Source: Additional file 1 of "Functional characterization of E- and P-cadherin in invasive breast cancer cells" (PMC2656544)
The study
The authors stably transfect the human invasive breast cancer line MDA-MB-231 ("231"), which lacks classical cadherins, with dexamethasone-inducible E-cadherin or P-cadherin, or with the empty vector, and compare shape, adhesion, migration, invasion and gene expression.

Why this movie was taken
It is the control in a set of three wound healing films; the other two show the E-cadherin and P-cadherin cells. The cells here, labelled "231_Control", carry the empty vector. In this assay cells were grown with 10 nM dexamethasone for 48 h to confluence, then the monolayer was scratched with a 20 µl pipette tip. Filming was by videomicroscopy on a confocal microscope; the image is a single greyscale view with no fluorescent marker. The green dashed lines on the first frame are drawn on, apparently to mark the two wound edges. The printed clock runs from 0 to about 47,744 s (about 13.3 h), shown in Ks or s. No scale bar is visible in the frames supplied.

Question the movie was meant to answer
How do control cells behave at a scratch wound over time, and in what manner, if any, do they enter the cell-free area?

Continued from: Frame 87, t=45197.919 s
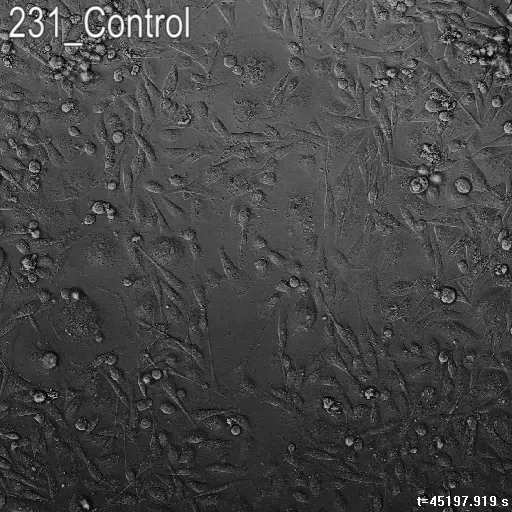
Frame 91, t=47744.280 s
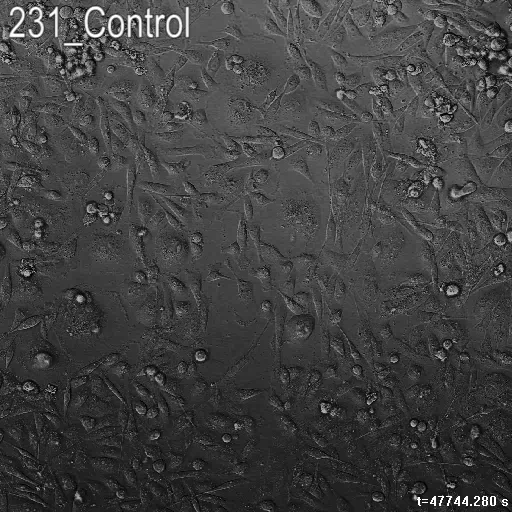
The control cells end the film still entering the wound separately, with the gap narrower but not closed after about 13.3 h. Over the last 42 minutes the diagonal cell thickened at its leading end, where a granular spindle body now lies over formerly bare substrate and reaches the opposite margin, while a thin process still runs back to its own side. Probably the front gripped and took up the cytoplasm before the rear let go, although a second cell using the same track cannot be excluded. At the bridge's open end, several angular and tapered cells crept slightly farther, with bare patches between them and no shared front.

Edge cells also lost spread area. The domed large spread cell, which has kept to its own edge all along, rounded further; a nucleolus-like spot stayed visible for most of this time, so mitotic entry is not shown and detachment or stress could explain it. A smooth round cell also appeared on the opposite side. In the crowd on the large cell's side, the large smooth sphere budded, then became a bent rod without clear division, so mitosis is unproven and death remains possible.

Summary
MDA-MB-231 cells without classical cadherins enter the wound one at a time. Each appears to alternate lamellar protrusion, adhesion and rear contraction, and free space probably favours protrusion. At 0 s the lane was wide, with a few isolated cells already in it. The cell-free share of the central band then fell steadily, from roughly 68% at 0.9 h to 53% at 4.1 h, 31% at 8.7 h and 16% at the end, and over the film both margins contributed about equally. Until about 14,600 s (4 h), constant shape change and neighbour exchange hid this small gain. By 17,188 s (4.8 h) a border cell stood alone in the lane, and at 22,281 s (6.2 h) bodies were catching up with lamellae. Migrants met lane cells and parted again around 26,100-27,400 s. By 33,739 s (9.4 h) scattered cells bridged one end, and by 40,105 s (11.1 h) a single cell had crossed farther along, leaving a wider gap between. At 47,744 s (13.3 h) this gap was smaller but not closed. Probable divisions added cells at the edges, in the crowds and inside the lane (near 36,900 s), while some rounded cells probably died. The molecular steps are inferred, since nothing is labelled.

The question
Control cells enter the cell-free area mainly as individuals, from both margins, unevenly and with frequent retraction. They do not advance as a continuous front. The movie answers the manner of entry clearly for this field: 17,188 and 22,281 s show detached migrants with bare substrate behind them, 27,373 s shows contacts lost, and 33,739-40,105 s shows a lone crossing beside a bare gap. In a 3D matrix, MDA-MB-231 cells likewise invaded as single cells (PMC6875428). The movie answers closure only partly, because filming ends with gaps and without a scale bar. Late crowding hides who follows whom, and division and cells present at 0 s also help fill the lane. Parting contacts need not mean weak adhesion alone: in neural crest cells, exchanging E- for N-cadherin makes colliding cells repel each other (PMC4552721). This film alone cannot show that missing cadherin causes the behaviour; the companion films, captioned as cluster invasion by the E- and P-cadherin cells, are needed, and their starting gaps differ.

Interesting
1. Several isolated lane cells barely moved for hours, and migrants later met cells near them. Scratch damage may have stalled them, or crowding may promote motility elsewhere; they might also seed bridging. Slow movement is well supported, the causes are guesses. Test: track cells seeded sparsely in clean gaps, with a viability dye.

2. Two cells from one margin crossed in turn at nearly the same place: a granular cell by about 40,105 s, then a diagonal cell whose cytoplasm gathered at its leading end while a fine process stayed anchored behind (41,378-47,744 s). The first may have left matrix or fibres that guided the second, or the gap may simply be narrow there. The first crossing is well supported; for the second, another cell on the same track is possible. Test: mosaic membrane labelling with paxillin imaging, then laser-cut the process.

3. The largest flat cells kept to the edges. The large spread cell never crossed: it stretched along the wound, withdrew its lamellar end into a club, slid back and finally domed up. A very large granular cell on the opposite side, traceable from at least 12,095 s, shifted only about its own width. They could be polyploid or senescent, or their lamellae may be blocked by smaller cells passing their flanks. Size and persistence are fairly clear, identity is not. Test: nuclear DNA content, senescence markers and lineage tracking.

